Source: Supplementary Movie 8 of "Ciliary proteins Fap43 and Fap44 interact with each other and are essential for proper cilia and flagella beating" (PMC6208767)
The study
The authors disrupt genes for ciliary proteins in the ciliate Tetrahymena thermophila and compare swimming and cilia beating between wild-type, mutant and rescued cells. Dyh6p and Dyh7p are the two dynein heavy chains of the two-headed inner dynein arm I1, one of the motors of the cilium.

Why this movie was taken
It belongs to a set of low-magnification recordings of free-swimming cells. It most likely shows DYH7coDel cells, in which part of the DYH7 gene was deleted from the macronuclear genome. It is a single greyscale panel without fluorescent markers; cells appear bright on a dark background. There are 120 frames. No clock or scale bar is visible in the frames supplied, and frame interval is not stated for this file; swimming paths in the paper were recorded for 3.2 s.

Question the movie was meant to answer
How do cells of this genotype swim, in speed and path?

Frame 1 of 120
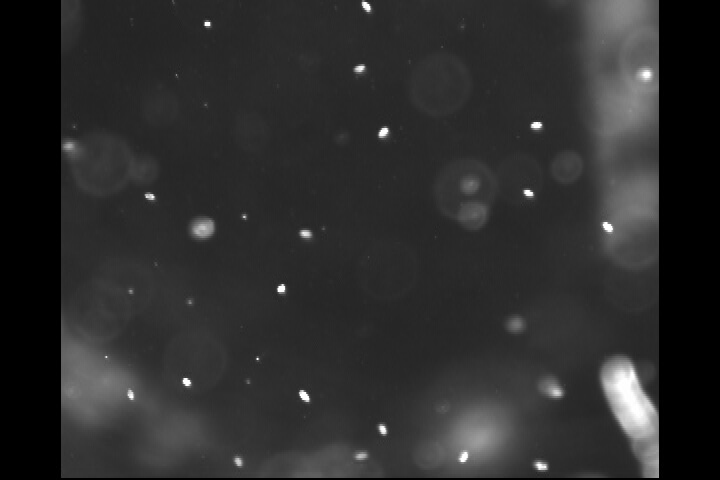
Each bright, compact oval in focus is probably one *Tetrahymena* cell, scattering light against the dark medium. It is a ciliate about 50 µm long that rows itself with hundreds of cilia set in lengthwise rows. Individual cilia are not resolved here, so the cell's path has to serve as the readout of their beating.

In each cilium, dyneins slide neighbouring microtubule doublets, and the axoneme turns that sliding into bends. Outer arms mainly set beat frequency, while inner arms shape the bend. The two-headed I1 arm, built on Dyh6p and Dyh7p, is a regulatory motor, and Fap43 and Fap44 belong to the complex that tethers its heads to the doublet. In earlier work, *Tetrahymena* lacking I1 swam slowly and failed at calcium-driven ciliary reversal. If these are DYH7coDel cells, their transcribed macronuclear gene is damaged, and the test is whether weakened bending costs them speed or alters their path.

At the start, roughly twenty cells lie well separated, with long axes pointing many ways, so they show no shared heading or crowding. Fainter discs and rings are probably cells or debris at other depths. One frame cannot tell swimming from stalled cells; displacement in later frames will.

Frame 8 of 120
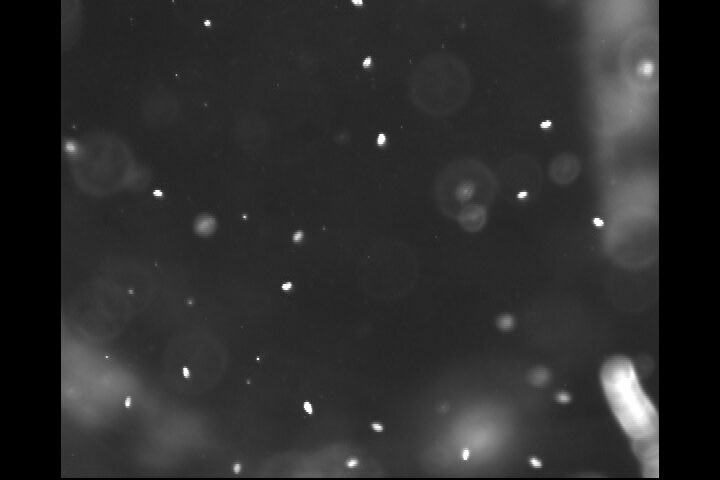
The cells are swimming actively, so whatever their genotype, their cilia still produce net thrust. Most in-focus cells advance about half to one body length over seven frame steps, in different directions, while nearby specks hold still; bulk flow of the medium cannot explain that. Several of the compact blurred discs move too, marking them as cells at other depths, and one overlapping pair beyond the focused group separates in opposite directions. The large faint rings stay fixed and are probably not swimmers.

Several cells swing their long axes markedly while advancing, whereas others hold their heading. *Tetrahymena* normally rotates as it follows a helical path, because its cilia beat obliquely to the body axis. This swinging is probably part of such a helix seen from the side, though a true turn could look alike over so short a stretch. No cell visibly backs up. Whether losing Dyh7p slows them cannot be judged without the frame interval and a wild-type comparison.

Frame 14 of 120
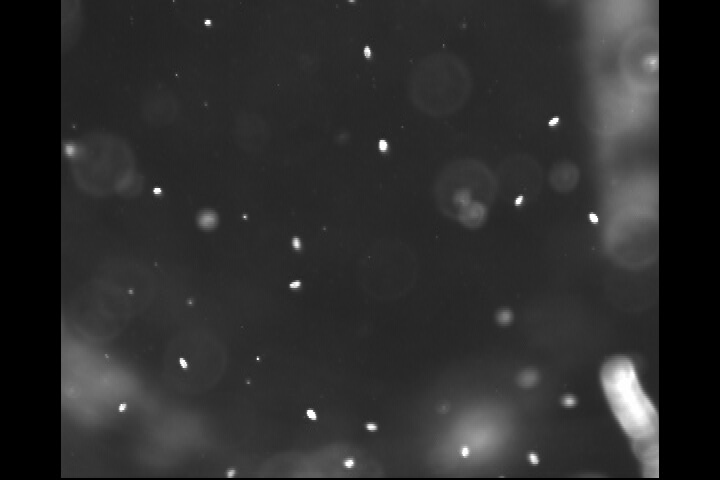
The cells keep swimming, and most posture changes fit bodies that rotate along curved or helical paths. Two cells bend only slightly while their bodies swing from leaning to one side of the mean path to leaning to the other. A third starts with its long axis nearly across its direction of travel and ends better aligned with it. A cell whose obliquely beating cilia spin it, so that the front end circles, would look like this, but so would a short arc of a true turn; a later reversal of the bend would favour the helix.

Most focused cells gain about half to one body length in six frame steps, but one cell at the left comes almost to rest around frames 10-13 and then starts to drift back. It shortens toward a round outline at the same time, so it is probably swinging through the viewing axis; a brief ciliary reversal cannot be excluded. Right of the centre, one of two overlapping blurred discs flares around frames 11-12 without a clear change in size, perhaps because a rotating cell turns a reflective flank to the light. A few other cells barely advance. That spread matters for the genotype, because a mutant with weak cilia and a cell swimming toward the viewer look alike here.

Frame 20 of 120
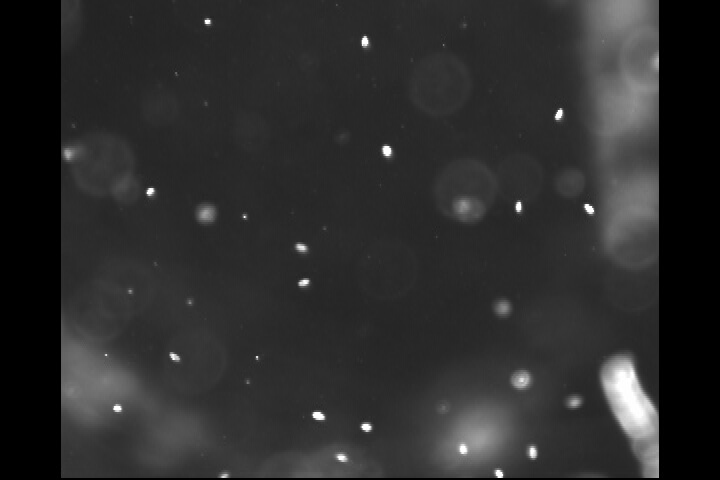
The cells keep rowing, and several now bend their paths as their bodies rotate. Of the two neighbouring cells near the centre, the upper one swings its long axis by about 60 degrees; it first heads mostly toward its neighbour and then increasingly parallel to it. Because heading and path turn together, its front end is being steered rather than just wobbling. One stretch of a wide helix would look like this, and so would a real turn; if it is a helix, the bend should later reverse.

At the left, the cell that had come to rest now heads back almost the way it came, covering about two-thirds of a body length with its long axis tilting anew. Because it passed through a nearly round stage, it probably swung through the viewing axis, as on a steep helix; a brief ciliary reversal would look similar, since front and rear cannot be told apart. Near the thick rod, a blurred disc starts to brighten sharply at frame 19 without growing or shrinking much, so a spinning cell may be turning a reflective flank to the light. Elsewhere cells gain from about a quarter to one body length in six frame steps. The small, compact spot near the top edge barely moves, so it may be stalled, seen end-on, or not a cell.

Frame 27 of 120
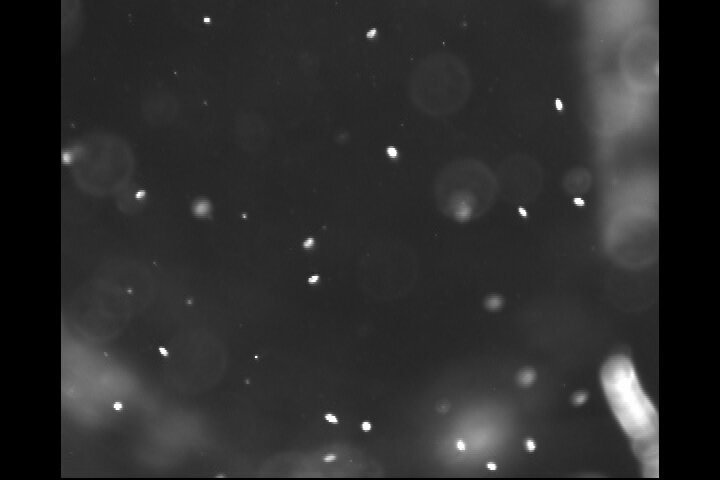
The upper of the two neighbouring central cells keeps turning in the same direction, so the predicted reversal of its bend has not appeared. Its long axis swings another 70 degrees or so, and its path changes from running alongside its neighbour to moving away from it. This could be the trough of one wide helical turn or sustained steering by uneven thrust around the body; the path ahead should separate them. The lower neighbour changes heading much less, so flow shared by both cannot explain the turn.

Near the right-hand haze, the upper cell also bends steadily, its path and its long axis turning together by about 40 degrees in the same sense as before, so it is curving rather than merely wobbling. The fastest cells gain about one body length, while the rounder cell below the centre hardly advances but pivots its long axis by about 55 degrees. Near the thick rod, a blurred cell brightens to a peak around frame 23 and dims again by frame 25, probably because it turns a different flank to the light. No cell clearly backs up, but nothing shows that the cells received a reversal stimulus, so this does not test an I1 defect.

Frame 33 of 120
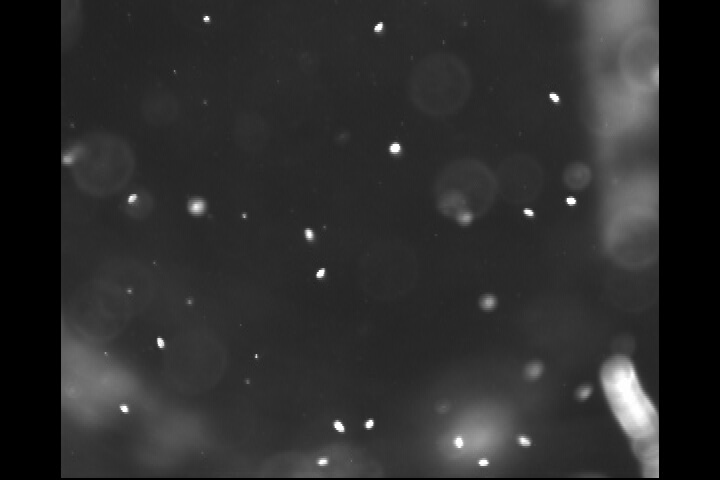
The cells are still swimming with their cilia driving both advance and steering, and the upper central cell has still not reversed its turn. Its long axis swings about another 50-60 degrees in the same sense, from leaning one way across its path, through alignment with it, to leaning the other way, while the cell draws only slightly farther from its neighbour. Together with the earlier turns, this suggests either a steep helix seen obliquely, which projects as a loop, or sustained uneven thrust; a narrow helix seen from the side would have bent back by now.

The lower neighbour now turns in the same sense, but several cells lower in the field turn the opposite way, so each cell is probably at its own phase of rotation. One of these is the nearly round cell below the centre, which pivots another 70 degrees and then creeps off in a new direction as it becomes more elongated. That is a working cell steering almost on the spot, partly pointing along the viewing axis, and not a paralysed one. Most focused cells gain about half to nearly one body length.

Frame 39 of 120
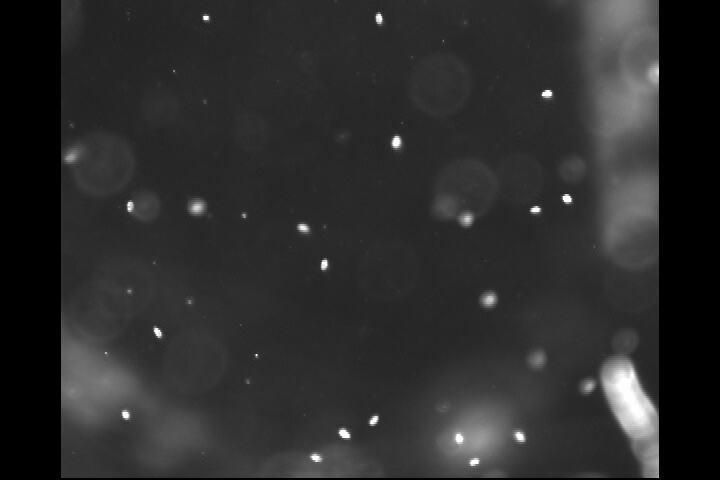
The cells keep swimming forward, and the upper central cell has almost closed a full loop. Its long axis swings another 50 degrees or so in the same sense as in every earlier interval, its path turns by the same amount, and it passes within about half a body length of its place in the first frame. Thrust and heading therefore change together throughout. Such a prolonged one-way bend makes circling from uneven thrust, or a steep helix seen obliquely, more likely than a narrow helix. Its lower neighbour turns the same way more gently, while several cells in the lower field turn oppositely.

The in-focus cell above the centre, nearly round before, lengthens along its path as it advances about half a body length, again suggesting foreshortening. A blurred cell right of the centre brightens and fades again while barely moving; it probably rotates a more reflective flank into view, though a change in depth could contribute. Most focused cells gain about half to nearly one body length, with no visible backing up.

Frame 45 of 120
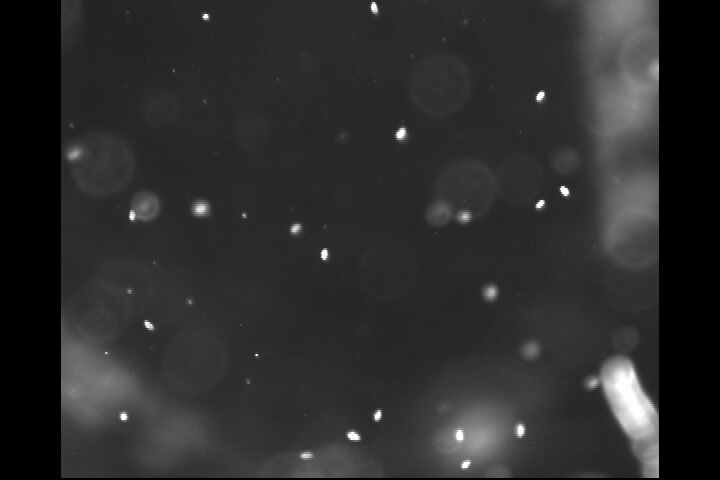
The cells are still rowing forward, and the upper central cell starts a second lap of its loop. Its long axis swings another 60-70 degrees in the same sense while its path curves by about 50 degrees, so body and path again turn together. A front end merely circling around a straight mean path would have left the track straight. Uneven thrust that makes the cell circle, or a steep helix seen nearly along its axis, fits better than a narrow helix. Its lower neighbour advances almost straight along its own axis.

Most other turning cells bend in that same sense, including several in the lower field, where opposite turns were seen before. At least two of these are the same cells, so their bends have reversed, as a narrow helix predicts. Two still turn the other way, so no common rotation of the medium is needed.

The faster cells gain about three-quarters to one body length, while a few that look short or upright creep. No cell visibly backs up, so forward ciliary beating appears to be maintained.

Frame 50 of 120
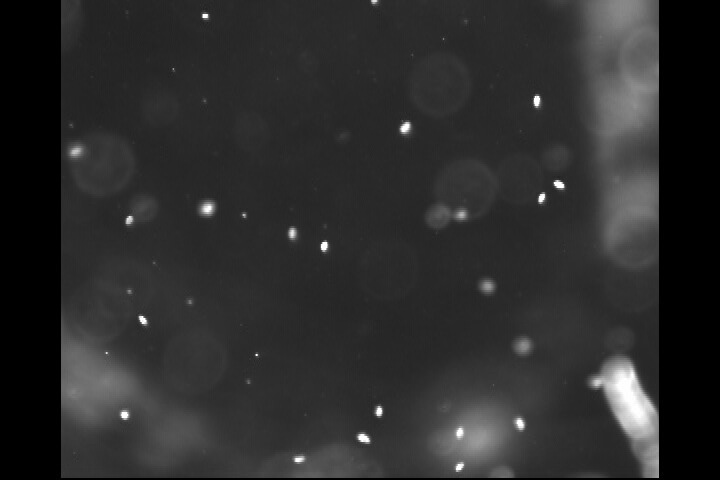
The cells keep rowing forward at a nearly steady pace, which fits continuous ciliary beating. Most focused cells gain about half to four-fifths of a body length in five frame steps. If these 120 frames span the paper's 3.2 s, an unconfirmed assumption, and a cell is 50 µm long, this would be roughly 200-300 µm per second, so any loss of I1 has not crippled thrust; without a wild-type comparison, a moderate slowing would go unnoticed.

The two central neighbours pass each other in opposite directions: the lower swims almost straight along its axis, while the upper turns its path by another 50 degrees and its long axis by about 35, still in the same sense. It therefore keeps circling beside a neighbour that does not, which points to a property of that cell or of its distance from a surface. Other cells swing in either sense, as expected if each is at its own phase of rotation.

At the left, a defocused cell that had just flared fades sharply by frame 48 without spreading much, so it has probably turned a reflective flank past the light, though a depth change may contribute.

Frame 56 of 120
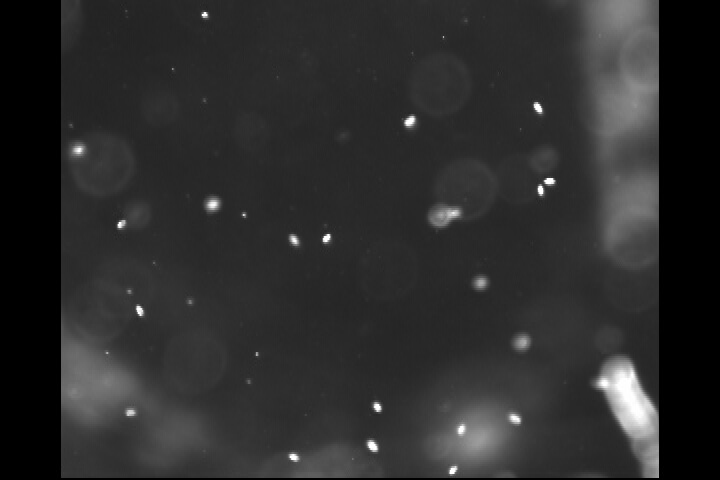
The cells keep rowing forward, and nearby cells pass or converge without a visible avoidance response. The two central neighbours draw level while travelling in opposite directions, about three body lengths apart. Their long axes swing in opposite senses, by roughly 20-40 degrees, so each cell's own rotation or steering explains this better than a shared current. Near the right-hand haze, two cells nearly halve their separation and keep advancing; any contact that might trigger a ciliary response has yet to occur.

Right of the centre, a defocused disc that hardly moves flares abruptly in the last frame. Its size barely changes, and it flares even on the side away from the blurred cell approaching it, so overlap or refocusing alone explains this poorly. As with the earlier flash in this area, a cell spinning nearly end-on could be turning a reflective flank to the light.

Most focused cells gain about half to nearly one body length, without visible reversal, so thrust remains steady.

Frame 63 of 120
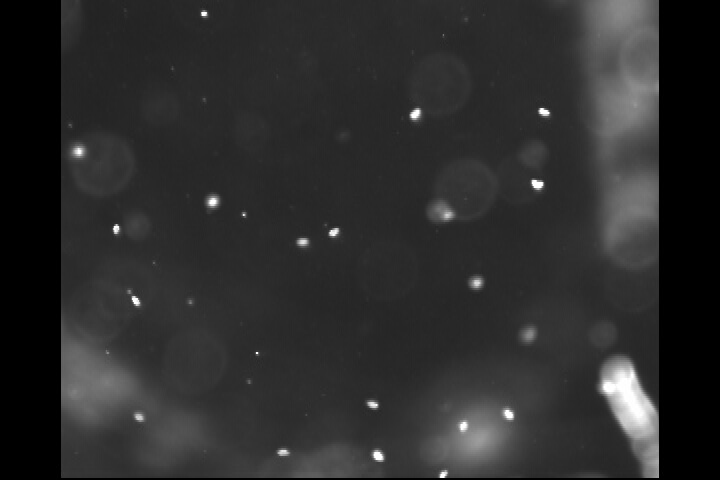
The two cells near the right-hand haze keep their cilia driving forward until their outlines meet and merge into a V. The merged outline then only creeps on, but the cells cannot be followed separately, so this is no sign of slowing. Both stay sharp, so real contact is plausible, but they could also be crossing at slightly different depths. In ciliates, a bump on the front end can open calcium channels and trigger ciliary reversal. Neither cell visibly backs away yet; a sideswipe would not necessarily provoke it.

The central neighbours no longer simply oppose each other: they turn in opposite senses and now share a component of travel, keeping their separation, again pointing to each cell's own rotation or steering.

Right of the centre, the flare fades within about three frames while the disc hardly moves, supporting a flash from a rotating cell. Below it, a slow blurred cell sharpens, so some swimming is probably along the viewing axis. Most focused cells still gain half to nearly one body length.

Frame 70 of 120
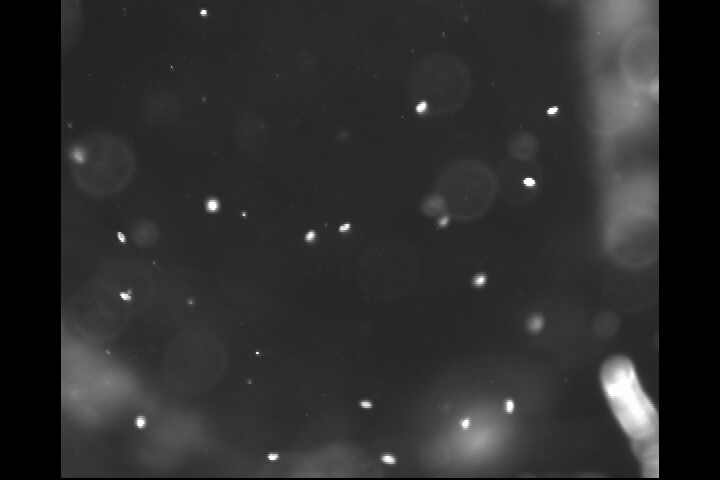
The cells keep rowing forward, and the predicted test of a bump response stays unresolved. Near the right-hand haze, the V closes into one oval about the size of a single cell, which advances roughly half to two-thirds of a body length. No second cell emerges or backs away, so the two bodies probably lie one above the other along the viewing axis. That favours crossing at slightly different depths over a head-on bump, though stacked, touching cells would look the same.

The central neighbours now travel roughly together: one advances along its axis, while the other swings about 60 degrees, again more consistent with individual rotation than shared flow. The cell above the merged pair bends its path and its long axis together by about 40 degrees, in the same sense as in every earlier interval. It has now turned through just over a full circle, so it loops much as the turning central cell does.

Right of the centre, the blurred disc and the cell overlapping it slide apart without visible reversal, and the slow cell below them becomes sharper and longer, further supporting foreshortening over paralysis.

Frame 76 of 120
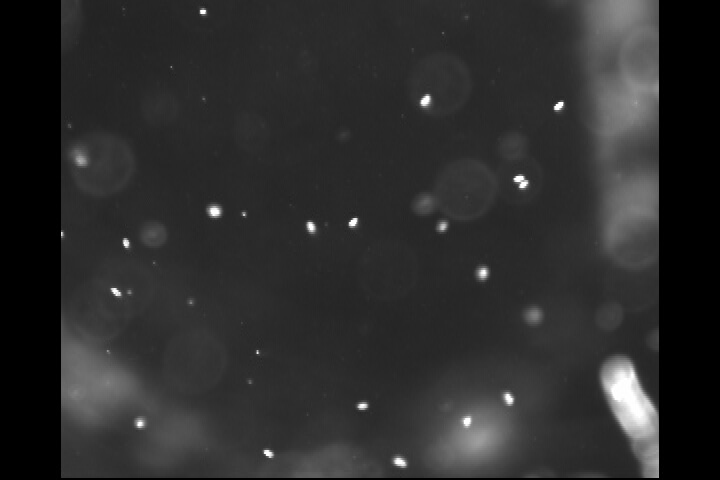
The cells keep rowing forward, and the merged pair near the right-hand haze comes apart, confirming that two bodies lay within that single oval. From about frame 73 the outline notches, and by the end two elongated cells lie staggered side by side after advancing together by roughly two-thirds of a body length. Neither backs away, so no ciliary reversal accompanies this close pass. They may have slid past each other at slightly different depths or brushed flank to flank. Without a clear front-end bump, this still cannot reveal a reversal defect from losing I1.

The left central neighbour bends its path and its long axis together by another 55-60 degrees, still in the sense it has kept from the start, so it is nearing the end of a second loop. Its companion swings in the same sense but more gently and heads away, so their gap widens.

A cell at the lower left shrinks to a nearly round outline and barely advances, probably from foreshortening. Other focused cells cover about a quarter to one body length.

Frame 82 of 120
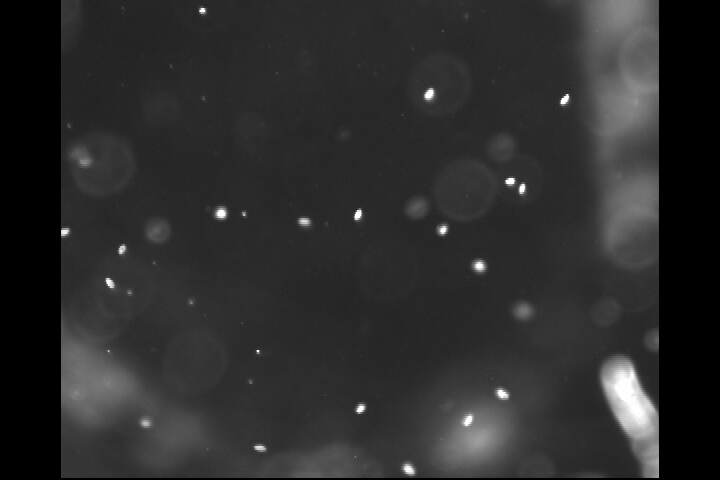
The cells keep swimming forward, and the pair near the right-hand haze now parts, each under its own thrust. The two bodies separate steadily to just over one body length: the upper cell advances nearly a body length along its axis, while the lower gains less than half and swings about 30 degrees onto a diverging heading. This gradual parting, without a backward jerk, fits a flank-to-flank or different-depth pass. Some hydrodynamic deflection is possible, but no bump response is visible, so it still says nothing about reversal without I1.

The central neighbours also drift farther apart. Their axes swing in the same sense, the left by about 45 degrees and the right by roughly half that, so each is probably at its own rotational phase.

The lower-left cell advances steadily but brightens, then dims sharply within about three frames; it probably turned a reflective flank to the light or changed depth, since its swimming did not pause. Focused cells elsewhere cover a quarter to one body length.

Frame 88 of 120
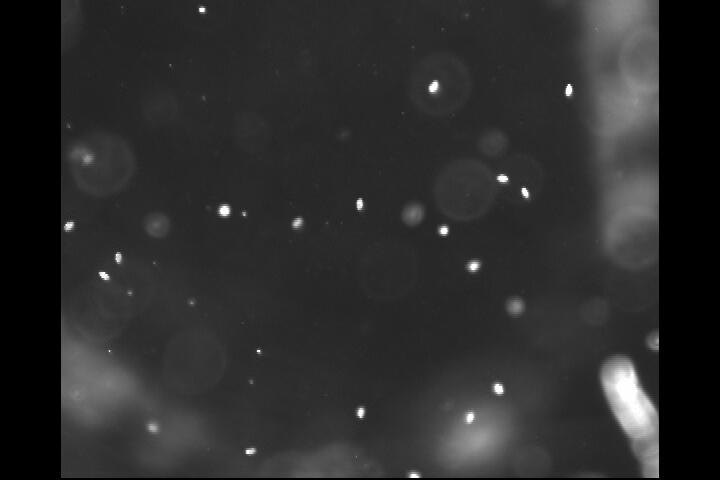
The cells keep thrusting forward, and the pair near the right-hand haze now goes separate ways, with their spacing nearly doubling to over two body lengths. The upper cell gains about two-thirds of a body length with its path bending by about 30 degrees. The lower gains about half while swinging another 40 degrees or so the opposite way, aligning with its outward track. Neither jerks backward, so this close pass probably left ciliary beating direction unchanged, though without a proven bump it still does not test I1.

Most cells that visibly turn, including both central neighbours, now swing in the same sense; the upper cell of the parted pair, the right-hand one of the two lower cells beside the bright haze and the lower-left cell are exceptions. Stationary specks argue against rotating medium. Independent helical phases could coincide briefly, but a shared handedness of cell rotation acting near a surface might also bias turning; only persistence would favour that.

The lower-left cell regains brightness while advancing about three-quarters of a body length, so its dimming was temporary, consistent with body rotation or a small depth change.

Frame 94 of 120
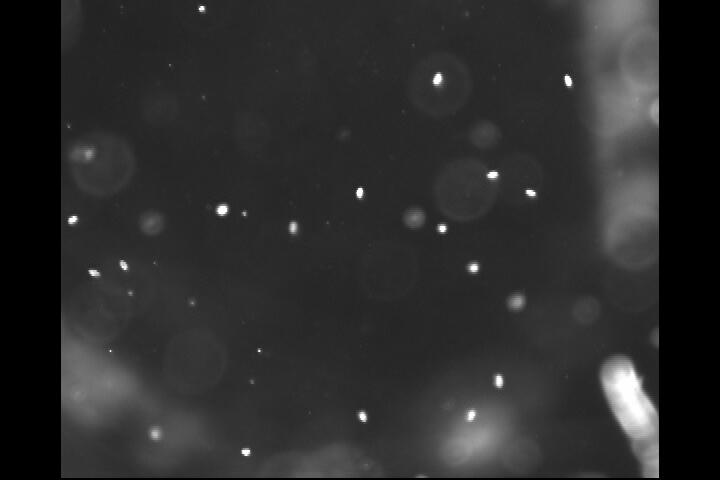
The cells keep rowing forward, and their turning largely continues to share one sense: both members of the recently parted pair, the left central neighbour, the two cells at the top right and some lower ones swing the same way, mostly by 10-50 degrees. The right-hand cell beside the lower bright haze and two cells at the lower left are clear exceptions, swinging oppositely. The cells that travel far swing alternately one way and the other, as on a narrow helix, so sharing one sense over a single interval says little; only the cells that loop have kept it throughout. A shared handedness near a surface therefore remains a guess.

The parted pair now lies about three and a half body lengths apart. The upper cell gains nearly a body length, while the lower gains about half and turns another 45 degrees or so. With no backing up, delayed reversal after the close pass now looks less likely.

Below them, a cell shortens to a nearly round outline and almost stops advancing across the view, again consistent with foreshortening. Elsewhere, elongated cells gain up to nearly a body length, so propulsion persists.

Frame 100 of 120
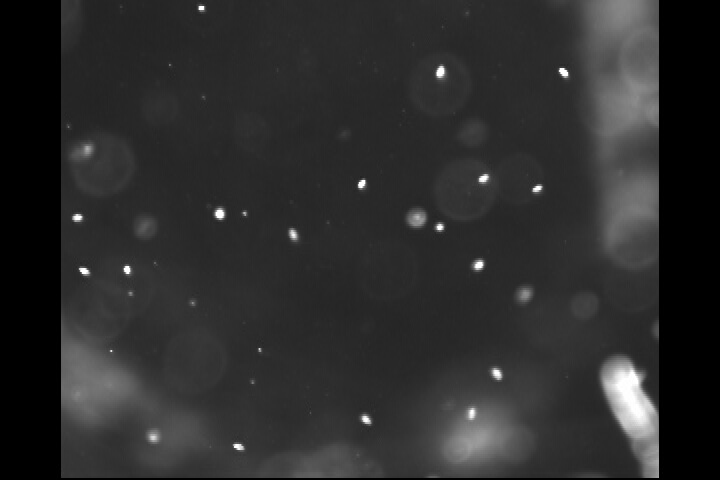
The cells keep propelling themselves forward, but the case for one shared turning sense weakens. The parted pair, the two cells at the top right and the right-hand cell beside the lower bright haze, previously an exception, turn alike. The upper of the two central cells and two cells at the far left turn the other way. Individual helical phases, perhaps with some surface bias, fit this mixture better than a common rule.

The parted pair widens to more than four body lengths without backing up. Its lower cell swings about 45 degrees while gaining about two-thirds of a body length, so it still rotates or steers well after the pass.

A nearly round cell below the pair becomes elongated as it advances about half a body length, again favouring foreshortening over paralysis. Nearby, a blurred disc that barely moves brightens abruptly in the last frame without changing size. It is probably the same cell that flared near frame 56, about 44 frames earlier, and a disc in the same group flared about 45 frames before that. Such evenly spaced flashes would fit a slowly turning cell that brings a reflective flank past the light once per turn.

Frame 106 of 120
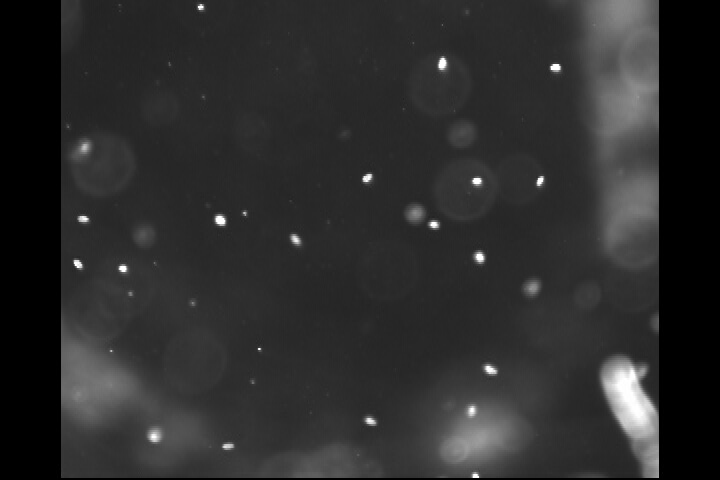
The cells keep rowing forward, and the cell below the parted pair keeps steering one way: its long axis swings by about 60-70 degrees while its upward track bends by about 50 in the same sense. Body and path turn together, so this is a curve driven by its own cilia and not a front end circling around a straight mean path. A wide helix seen obliquely or uneven thrust around the body would do this.

The parted pair, which turned alike before, now turn in opposite senses as they separate to between five and six body lengths. The upper of the two central cells and one at the far left also turn against the majority. This further favours individual helical phases, though a weak surface bias remains possible.

The blurred disc's flash peaks by frame 101 and fades by about frame 103 without a clear change in size. It is about as brief as the earlier flare, again fitting a flank that catches light as the cell rotates. Most focused cells gain half to nearly one body length, without visible reversal.

